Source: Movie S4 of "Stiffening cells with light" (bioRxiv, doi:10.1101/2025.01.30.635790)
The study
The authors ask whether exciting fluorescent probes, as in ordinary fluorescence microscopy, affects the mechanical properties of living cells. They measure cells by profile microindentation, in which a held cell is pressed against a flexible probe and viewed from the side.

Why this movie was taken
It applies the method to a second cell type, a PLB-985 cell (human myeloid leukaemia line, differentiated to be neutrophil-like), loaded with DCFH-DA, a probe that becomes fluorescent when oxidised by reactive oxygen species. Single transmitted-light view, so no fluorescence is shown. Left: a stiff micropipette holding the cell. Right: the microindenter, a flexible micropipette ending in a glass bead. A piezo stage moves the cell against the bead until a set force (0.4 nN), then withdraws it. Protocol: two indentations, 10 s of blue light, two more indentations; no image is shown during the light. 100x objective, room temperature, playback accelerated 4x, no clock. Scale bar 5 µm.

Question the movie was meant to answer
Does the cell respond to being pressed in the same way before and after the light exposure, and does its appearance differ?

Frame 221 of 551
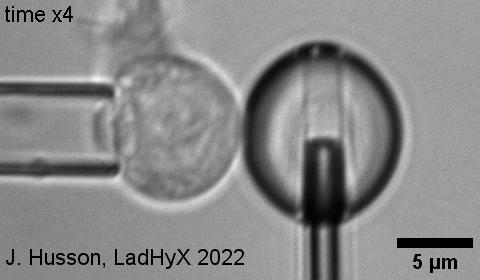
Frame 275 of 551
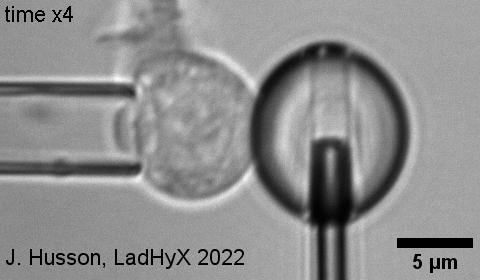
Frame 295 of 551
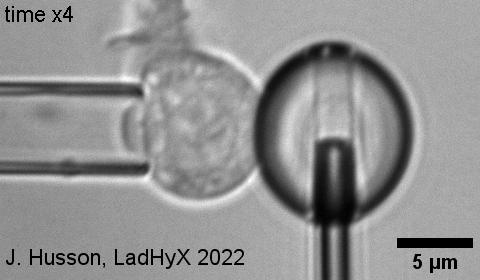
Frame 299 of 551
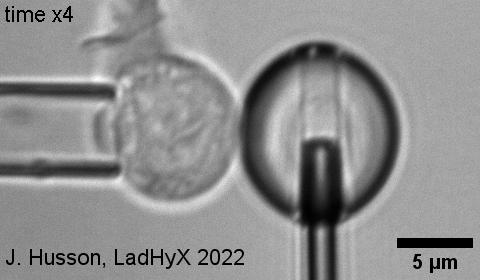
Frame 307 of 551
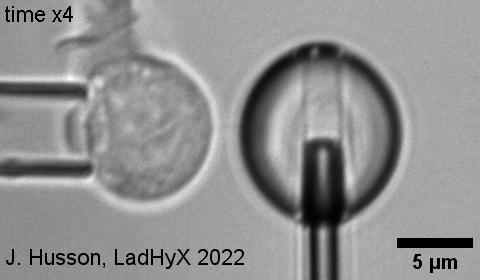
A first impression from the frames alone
The protrusion and the cell interior stop moving together across the gap where the protocol places the light. Seen: the structure behind the cell reshapes from a blurred mass (1-189) to a fine point (221), a long spike (252-268) and a curved, toothed form (275-295). From 307 to 551 it keeps the same hooked outline, although the cell is moved, pressed twice and released. The internal grains and oblique streaks also keep a nearly constant pattern. The pipette stays equally sharp, so defocus alone does not explain this. Inference: protrusion dynamics and cytoplasmic movement are arrested along with stiffening. This resembles a fixation-like or cross-linked state more than simple contraction. The background raises only mechanics and appearance, so loss of motion could be an independent, label-free sign of phototoxicity. Caveat: the spike may already have been slowing between 283 and 299, before the gap.

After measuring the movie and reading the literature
Blue light seems to freeze one restless cell
One neutrophil-like cell that was reshaping a spiky protrusion and rearranging its contents became almost motionless across the gap where blue light excited its dye, and stayed that way through two more presses; no unlit cell of this type was filmed to prove the light was the cause.

This is one PLB cell, and no unlit PLB cell was filmed, so the cause cannot be tested directly in this cell type.

In its first two indentations the cell is visibly active. The structure beside the pipette goes from a blurred sheet to a spike and a toothed hook, and the granules rearrange. Across the gap where the protocol places blue light, both stop.

Over 20 frames the protrusion image changed by 0.043 while pressed in cycle 2, and by 0.0044-0.0056 in later windows, against noise of about 0.003. Comparing frames at the same pipette position, the interior differed by 0.0245 between cycles 1 and 2 but by 0.0047 between cycles 3 and 4, near the noise of 0.0038, despite a press and release in between. The bead image is equally stable throughout, pacing is constant and no frames are repeated. The spike had not slowed beforehand. Some early reshaping is the structure entering focus, pipette patches also steadied a little, and the hook still drifts slightly afterwards.

In the before-after movies, 3 of 3 lit cells and 0 of 2 unlit cells end near noise. One lit cell, endothelial, was already still before the light and so tells us little. The two unlit cells also quietened, about 3.3- and 1.7-fold, so pressing or time contributes. A short-lag version of the test did not separate lit from unlit T cells. In the activation movie one lit T cell became still. In the two-colour movie 3 of 4 T cells fell quiet, without an unlit control.

The likeliest reading is that light plus probe stopped the cell, at about 0.8. The mechanism is untested. Cross-linking fits because the cell is also stiffer; loss of active transport fits too, since photosensitiser light can stop internal traffic with little change in viscosity (PMC3874004). Arrest may have been prompt, but no image was taken during the light.

The authors already describe and plot freezing of T-cell protrusions, and liken it to cells 'frozen' by light (PMC4611486). For PLB cells they plot stiffness only (Fig. 5B). What is left as new is one further cell type and the arrest of its interior together with its protrusion. It is a modest new case of a known effect.

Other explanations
1. Loss of active transport and polymer turnover without true cross-linking: about 0.35 as the main cause of the stopped motion. For: photosensitiser activation cut endosome diffusion 20-100 fold with a viscosity rise of twofold or less (PMC3874004). Against: this cell is also stiffer. Both can act together. This is a rival on mechanism, not on the light as cause.
2. Spontaneous end of a protrusion episode, by chance at the gap: about 0.1. For: one PLB cell, no unlit PLB. Against: interior stops too; the two informative lit before-after cells agree.
3. Repeated pressing, retraction or time: about 0.06. For: both unlit cells quieted, 3.3-fold and 1.7-fold after noise; S5 has no unlit control. Against: they stay about 7 and 12 times above noise, against about 1.2 times here, and the first retraction did not stop motion.
4. Focus, pacing or repeated frames: about 0.03. For: pipette patches fell a little; the structure came into focus during cycle 2. Against: bead unchanged, speed unchanged, no duplicates.
5. The spiky structure is debris or another cell: not excluded from one plane; it would not explain the interior arrest.

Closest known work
Nearest: the source preprint itself (opened), T-cell protrusion freezing by light plus probe. Same kind of event; differs in cell type and probe, and it does not measure the interior.
PMC4611486 (opened, passages): Waldchen 2015, strongly irradiated cells 'frozen', without residual mobility 'as if they would have been fixed by light'. Same outcome; far higher dose, adherent lines, no mechanics.
PMC3874004 (opened): Aubertin 2013, activated photosensitisers cut endosome motion 20-100 fold with little viscosity rise. Same internal arrest; differs in probe, tracer and cell, and points to microtubule loss.
PMC6458150 (opened, passages): label-free intracellular motion vanishes on paraformaldehyde and falls under UV; label-free motion as a readout already exists.
PMC8718804 (abstract only, not opened): blue light and motility in PC3 cells.
Left as new: the effect in one PLB cell, protrusion and interior together, with an image comparison between cycles.

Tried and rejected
Slowing before the gap: rejected. Changed pacing or duplicates: rejected. Focus or camera change: bead unchanged. Pipette patches were poor controls and fell slightly. Short-lag interior change in S3 and S9 did not discriminate lit from unlit; the same-position test was adopted after that, so it was chosen after seeing a null result, and was then applied alike to all before-after movies. Whole-patch registration failed in parts of S5, so only first frames of cycles with hand-placed boxes were used; column 4 is incomplete. Tests that could not be run: unlit PLB, lit probe-free PLB, images during the light, labelled actin.

